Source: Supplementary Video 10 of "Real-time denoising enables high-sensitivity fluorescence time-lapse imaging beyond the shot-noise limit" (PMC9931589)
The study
The authors train a neural network on noisy recordings themselves, without clean reference images, and test it on several kinds of two-photon movies from living animals.

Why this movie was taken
It is the 3D test on a neurotransmitter sensor. Cortical astrocytes of a wild-type mouse (C57BL/6J) express GRAB-ATP1.0 from a virus injected in visual cortex; green reports extracellular ATP. Before imaging, a stationary laser focus (200 mW, 5 s) ablated tissue at the centre of the imaged volume. The mouse was awake and head-fixed; imaging power was kept below 40 mW. After a title card, the same volume is shown twice from the same viewpoint: raw data left, DeepCAD-RT output right, as 3D maximum-intensity renderings with brightness adjusted to look similar. Volume 350 × 350 × 60 µm, 30 planes, 1 volume per second; the full recording lasted 1 h. Clock bottom right (probably min:s); scale bar 40 µm. The viewpoint may be animated.

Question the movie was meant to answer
Where and when does the extracellular ATP signal change in the tissue around a laser injury, and how do the raw and processed volumes compare?

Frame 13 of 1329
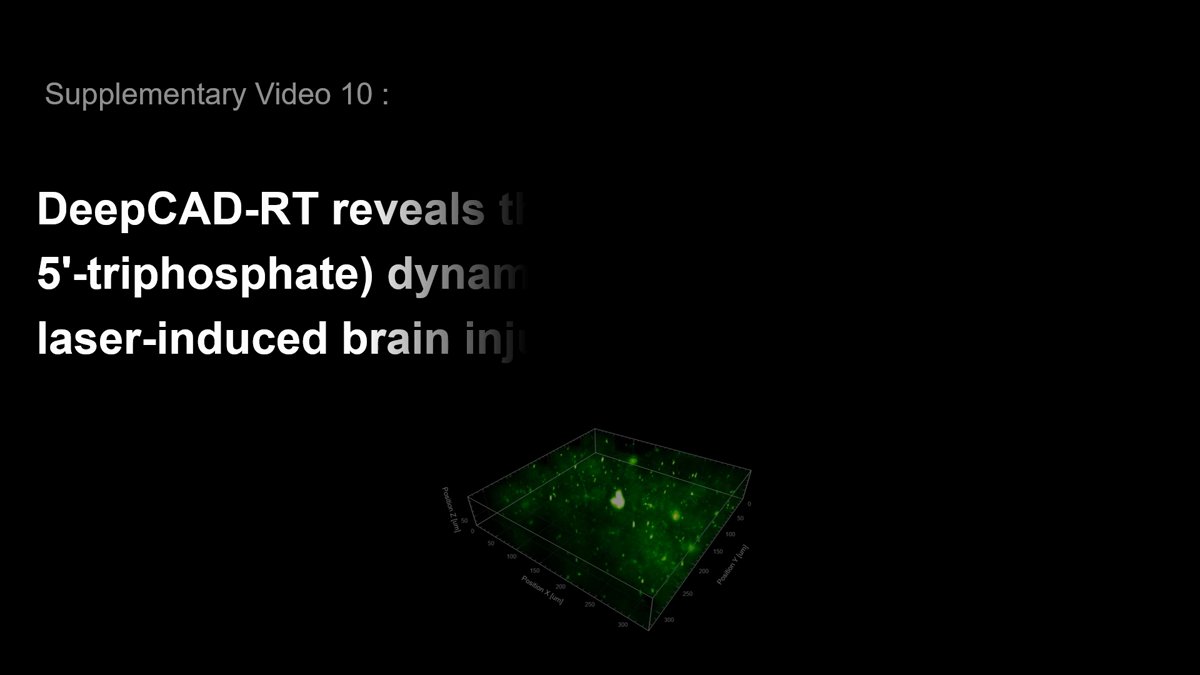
The system is the visual cortex of an awake mouse, where astrocytes carry GRAB-ATP1.0 on their outer membrane. The sensor is built from a P2Y1 receptor fused to a fluorescent protein, so it brightens when ATP outside the cell binds. In healthy cortex, cells hold ATP at millimolar levels inside, while ectonucleotidases such as CD39 keep it very low outside. That steep gradient makes leaked ATP a danger signal: known from other work, it acts on purinergic receptors on neighbouring astrocytes and draws microglial processes through P2Y12. The laser burn should have ruptured cells at the centre, and the experiment asks where and when ATP then appears in the surviving tissue around it.

The title-card rendering already shows injured cortex, at an unstated time. A compact, near-saturated core sits close to the middle of the volume, probably the ablation site; it may combine ATP-bound sensor with autofluorescence from burnt tissue. Around it, the astrocyte network gives a dim, uneven glow, reflecting sensor expression as well as ATP. Small bright spots are scattered through the volume, and could be local ATP release or stable fluorescent deposits. Only their behaviour over time can separate these, and nothing dynamic can be read yet.

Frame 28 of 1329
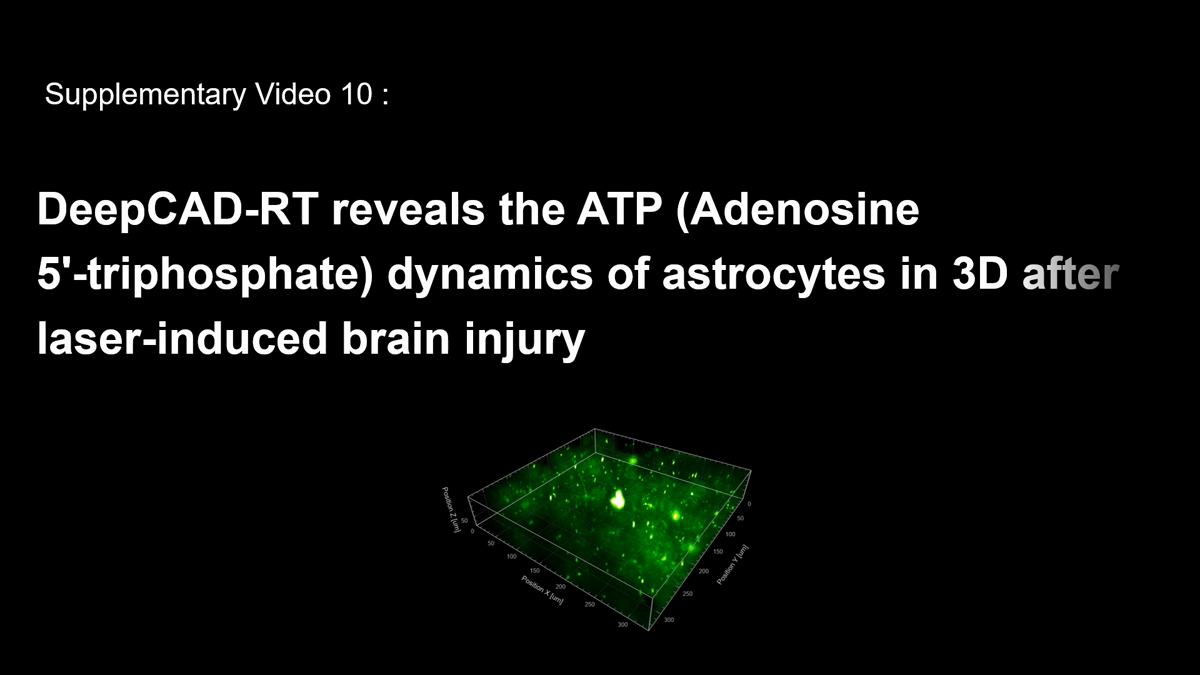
The astrocytes show no ATP response over this interval. The sensor signal seems to rise everywhere, but the rendered box and its axis labels brighten with it, so this is the title card fading in rather than ATP binding. The core and the scattered spots keep their positions and shapes, as expected if this is a single still volume; their persistence here therefore cannot tell stable deposits from ATP release.

The dimness of the astrocyte network in my first note was partly this fade. At full brightness, the network glows unevenly across the tissue, and the bright spots fall into two kinds: many small, sharp points, and a few broader patches with soft edges, including one near the far edge of the volume and one beside the core. The soft patches could be ATP spreading from a local source and binding sensor on nearby processes, or simply strongly expressing astrocytes. A transient rise and fall would favour release.

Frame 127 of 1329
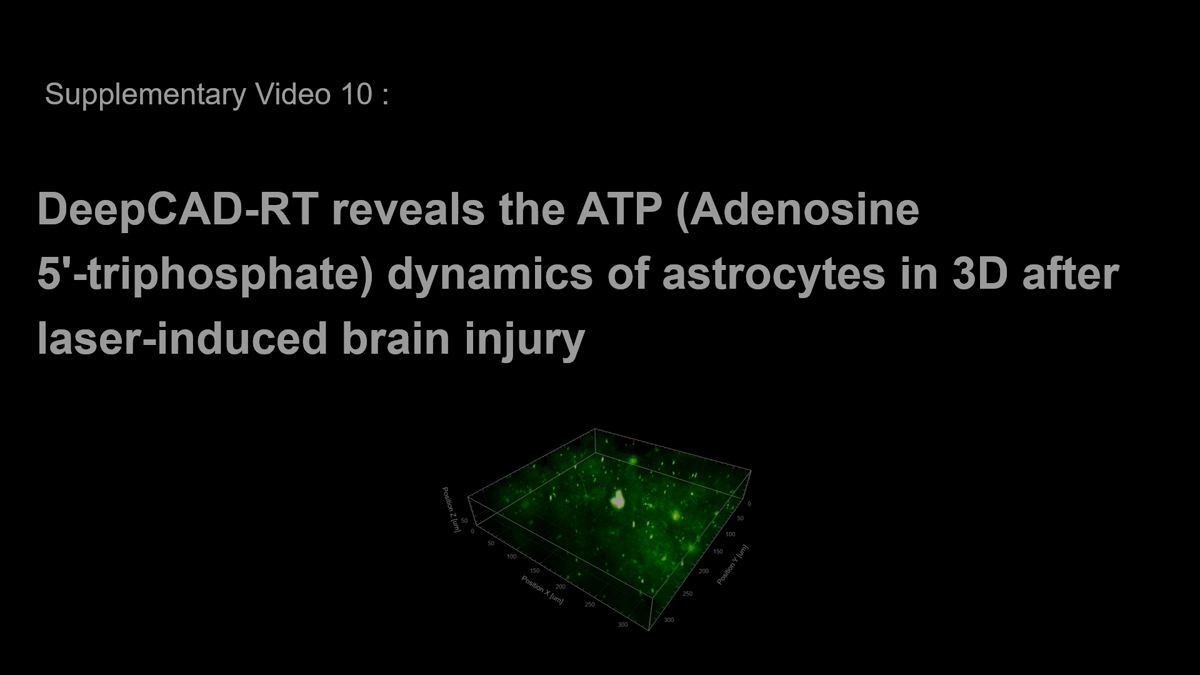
The astrocytes show no change in extracellular ATP here. The sensor signal drops across the tissue, but the lettering and the box edges dim along with it, so the title card is fading out and ATP is not being cleared. Real clearance, by diffusion and ectonucleotidases, should dim ATP-bound sensor selectively, leaving burnt-tissue autofluorescence and stable deposits bright. Instead the core, the sharp points and the soft patches all fade together and keep their shapes and places, as a single still volume would.

The open questions therefore stand: whether the core is mostly bound sensor or burnt tissue, and whether the soft patches are release sites or strongly expressing cells. The time-lapse itself should test the second, because a patch that appears and fades while its neighbours stay steady would point to local ATP release.

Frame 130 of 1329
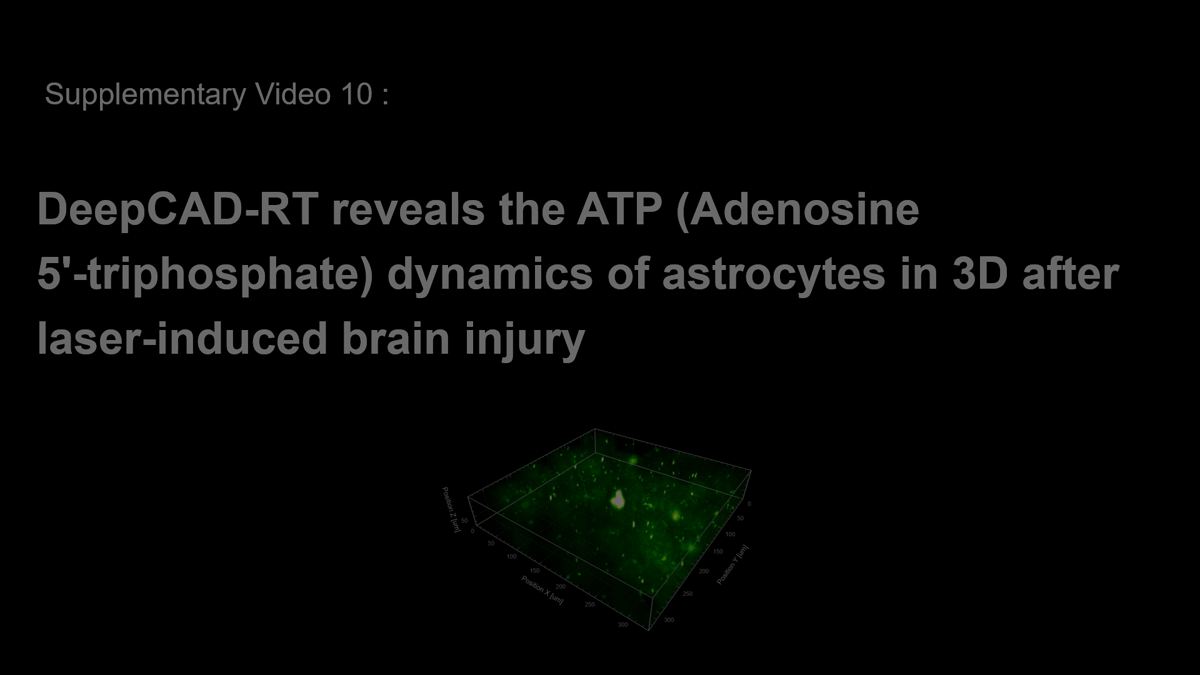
The astrocytes and the extracellular ATP around them show no change over this interval. The GRAB-ATP1.0 signal keeps falling, but the injury core, the sharp points and the soft patches dim in step with the lettering and box edges and hold their shapes and places, so this is still the title card fading out. It says nothing about ATP clearance, sensor unbinding or the nature of the core, and the tissue's response to the burn can only be read once the time-lapse begins.

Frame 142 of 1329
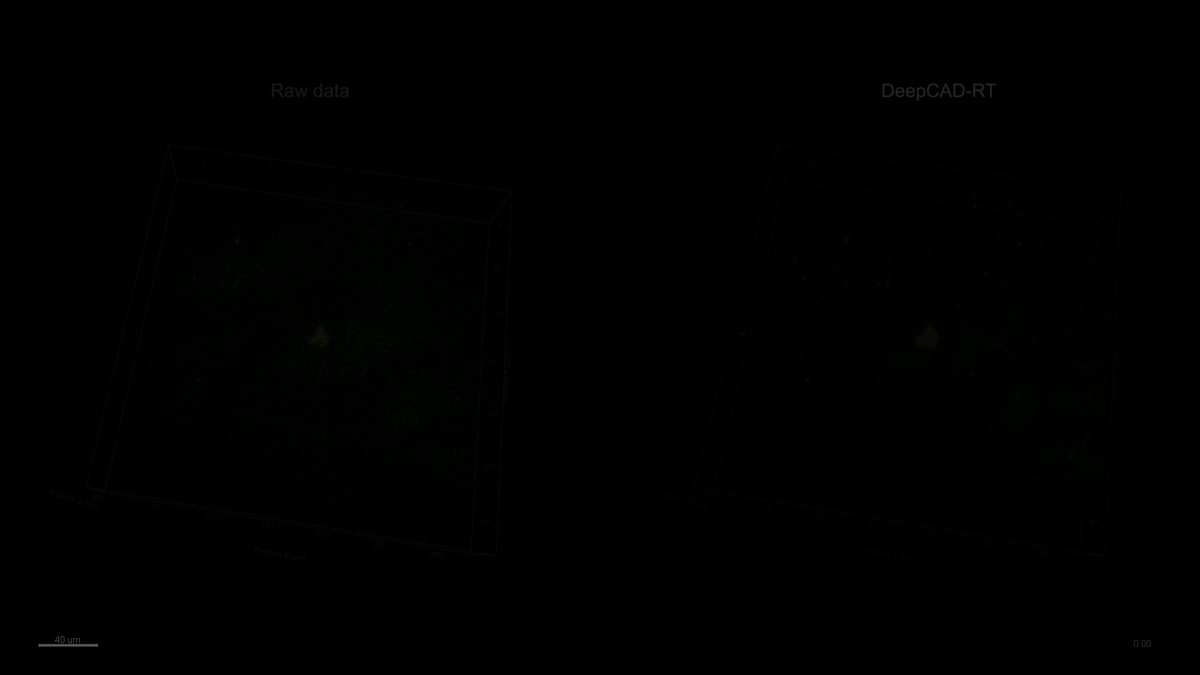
The injured cortex enters the time-lapse here, at clock 0:00, with the core already the strongest source and no distinct shell or wave of ATP-bound sensor around it. The burn came before imaging, so ATP spilled from ruptured cells has probably already begun to diffuse away and be hydrolysed by ectonucleotidases; the interval between burn and recording is not given. A core this compact also fits burnt-tissue autofluorescence, and one moment cannot decide.

The astrocyte network glows unevenly, with a broad brighter region toward one corner of the volume and another beside the core. Both appear in the raw and processed volumes, so they are real fluorescence, from denser sensor expression or higher ATP. The raw volume buries most of the sharp points in photon noise, though a few show in both. The view is still fading in, so faint patch edges are unreliable and coming brightening is not yet ATP release.

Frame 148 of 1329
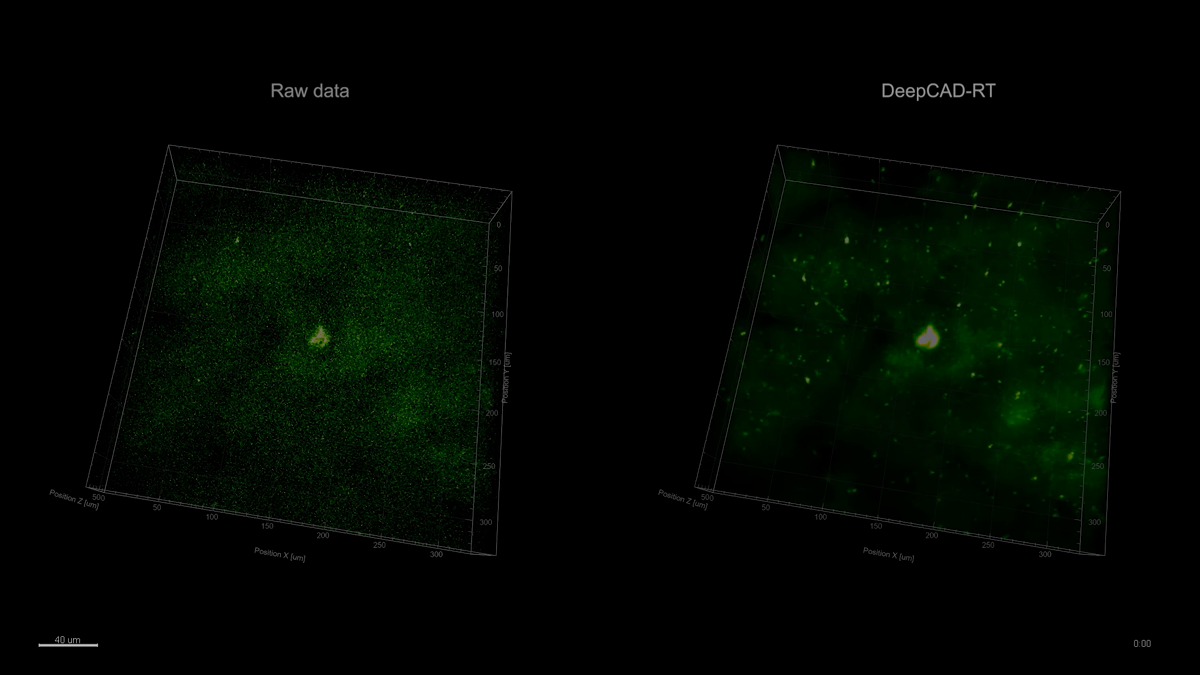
The astrocytes show no ATP response here: the clock still reads 0:00, and the core, points, patches, lettering and box edges brighten together, so the fade-in is continuing over what is probably one volume.

The fuller brightness does show the starting state of the tissue. The patches that looked separate in my last note merge into a continuous, uneven glow, as expected from astrocytes whose fine processes tile the cortex and carry sensor throughout. Darker gaps run through this glow in the processed volume, including one beside the core; these may be blood vessels or poorly infected tissue, but they could also be tissue where the burn destroyed sensor-bearing membrane.

The injury core is only about 15 µm across, roughly the size of a cell body, with no graded halo centred on it. At this moment, then, there is no sign of a strong ATP plume spreading outward from the burn, although a weak one could hide in the uneven baseline.

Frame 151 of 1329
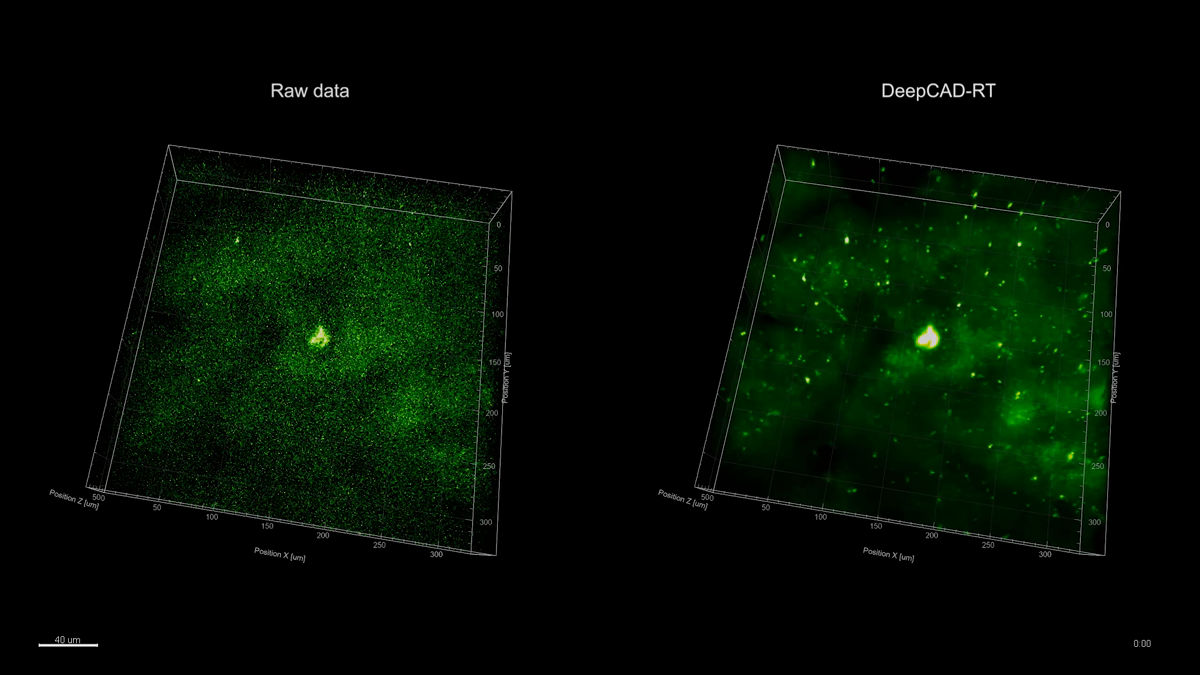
The astrocytes again show no ATP response that can be read: the clock still reads 0:00, and the sensor signal, lettering and box edges brighten together while the core, points and patches keep their shapes and places. The fade-in is nearly but not quite complete, so this view shows where signal lies but is not yet a brightness baseline. A release already under way would look the same here as a fixed patch.

The fuller view qualifies my last note. The core has no symmetrical halo, but a soft, incomplete arc of glow lies along one side of it, separated from it by a darker band. Surviving astrocyte processes at the wound edge could be binding leaked ATP there, with the band marking damaged, sensor-poor tissue; uneven expression would look the same. A thin beaded line farther away in the processed volume may be an astrocyte process or a structure along a small vessel. If the arc reports leaked ATP, it should spread or fade as diffusion and ectonucleotidases act, whereas an expression pattern should persist.

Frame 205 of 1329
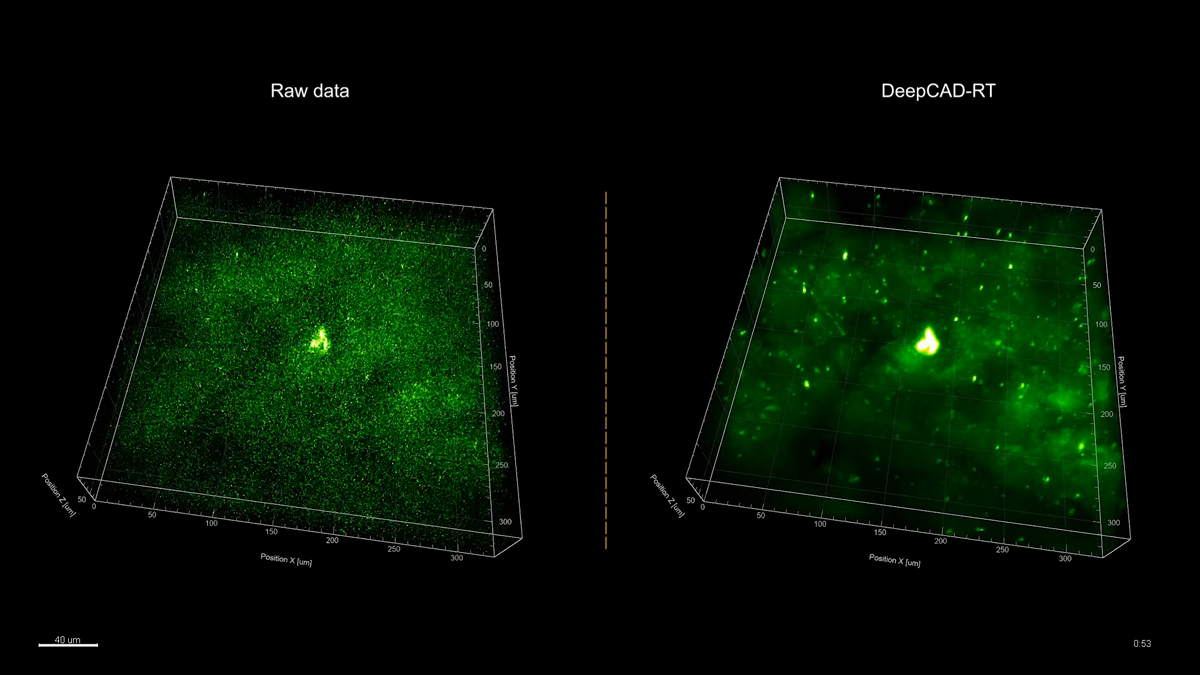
The cortex now shows discrete, transient rises in extracellular ATP, well away from the burn. One rounded patch, some 100 µm from the core, is already bright at 0:01, holds until about 0:16 and then fades over half a minute, so its release was under way when the recording began. A smaller patch on the opposite side of the core appears at about 0:13, peaks at 0:16 and is nearly gone by 0:34. A third, beside the first, rises within about 6 s, peaks at 0:31–0:34 and is largely dim by 0:53. A faint patch toward the far edge is clear at 0:04 and gone by about 0:20.

The first and third also show in the raw volume, so denoising did not invent them. Neighbouring points stay steady, which argues against a brightness change or tissue motion. Each patch is tens of micrometres wide and stays put, as expected if one cell releases ATP that diffuses locally before ectonucleotidases remove it. Astrocytes releasing through channels or vesicles are plausible sources, but the sensor shows where ATP binds, not who released it.

The core and its arc persist, with no wave leaving them, favouring stable fluorescence there.

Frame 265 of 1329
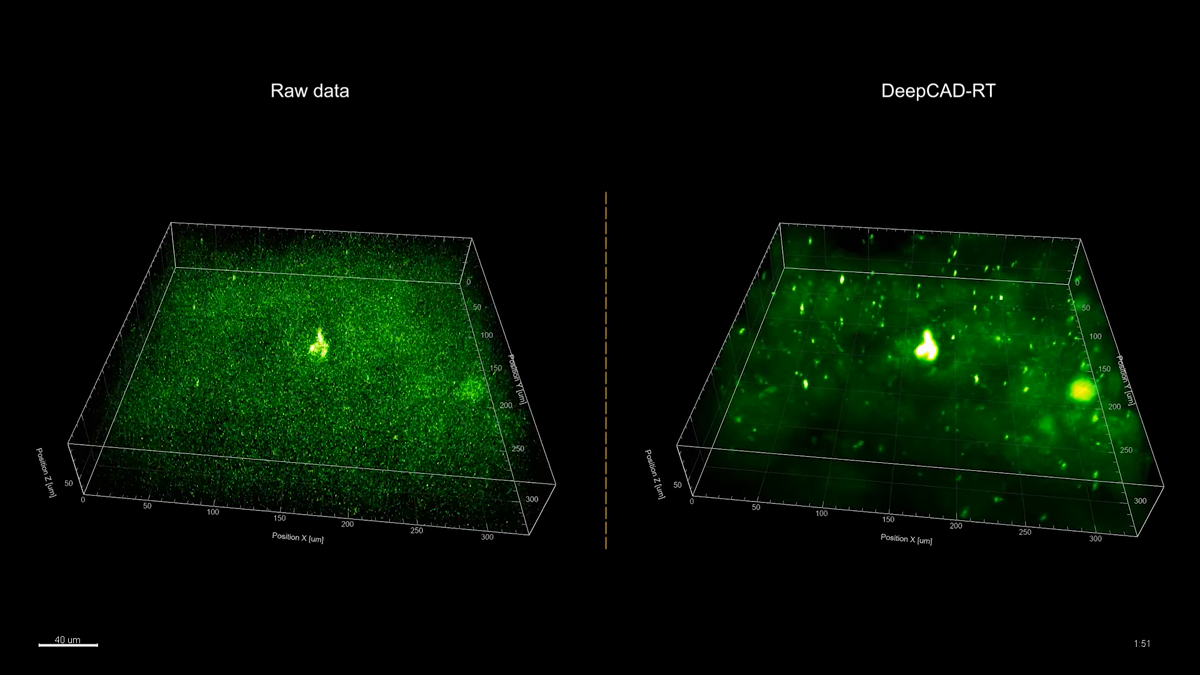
The cortex keeps releasing ATP in brief, separate bursts at scattered sites. A rounded patch more than 100 µm from the core, absent at 1:08, is near full strength by 1:11, below half by 1:20 and nearly gone by 1:42. Across the core, a smaller patch begins at 1:39, peaks at 1:42 and has mostly faded by 1:51. Meanwhile a stronger one, about 20–25 µm wide, lights up near the tissue edge between 1:45 and 1:48 and is still strong at 1:51. All three also show in the raw volume.

Their positions on opposite sides, with quiet tissue between, argue against one wave spreading from the burn and favour independent local sources. Onset within 3–6 s and slower fading fit a short release followed by diffusion and enzymatic breakdown, though sensor unbinding also shapes the decay. Whether the injury triggers these bursts is unknown without pre-burn data.

The diffuse glow on the side of the latest burst weakens from 0:53 to 1:42, so part of it was probably lingering ATP. The core looks taller only because the tilting view reveals its depth.

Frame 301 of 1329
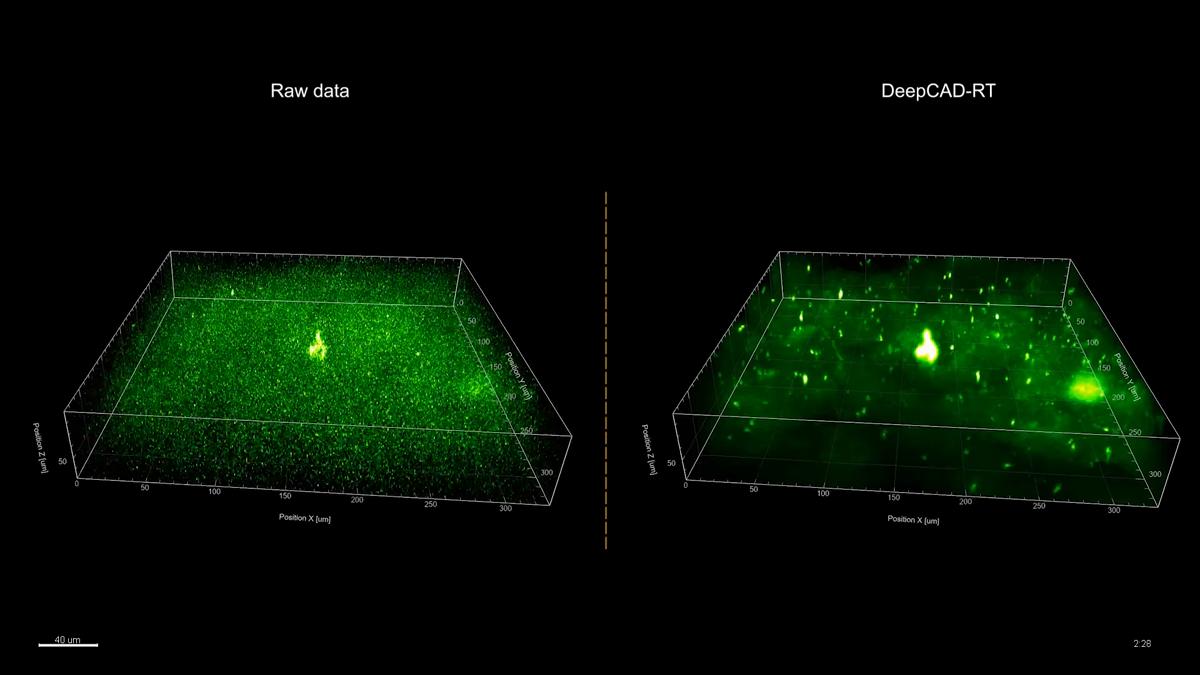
The cortex releases ATP again at a site it has just used. The patch near the tissue edge, strong at 1:48–1:51, falls to about a third of that by 2:06 without clearing fully. By 2:09 it is back at full strength within a few micrometres of the first pulse, grows broader, stays strong to about 2:21 and is fading at 2:28. Both pulses show in the raw volume.

A second rise within about 3 s, before the first pulse has cleared, favours a source that can release more than once, perhaps one astrocyte or another cell there, over a single rupture emptying a dead cell. Two neighbours overlapping in this projection remain possible. Because the first pulse lost about 40% within 6 s, slow sensor unbinding alone is unlikely to explain the longer second one; release was probably larger or more sustained.

A weaker patch farther along the same edge rises at 1:51, peaks near 1:54 and fades by about 2:06. The core stays steady, and no ATP front links it to these sites.

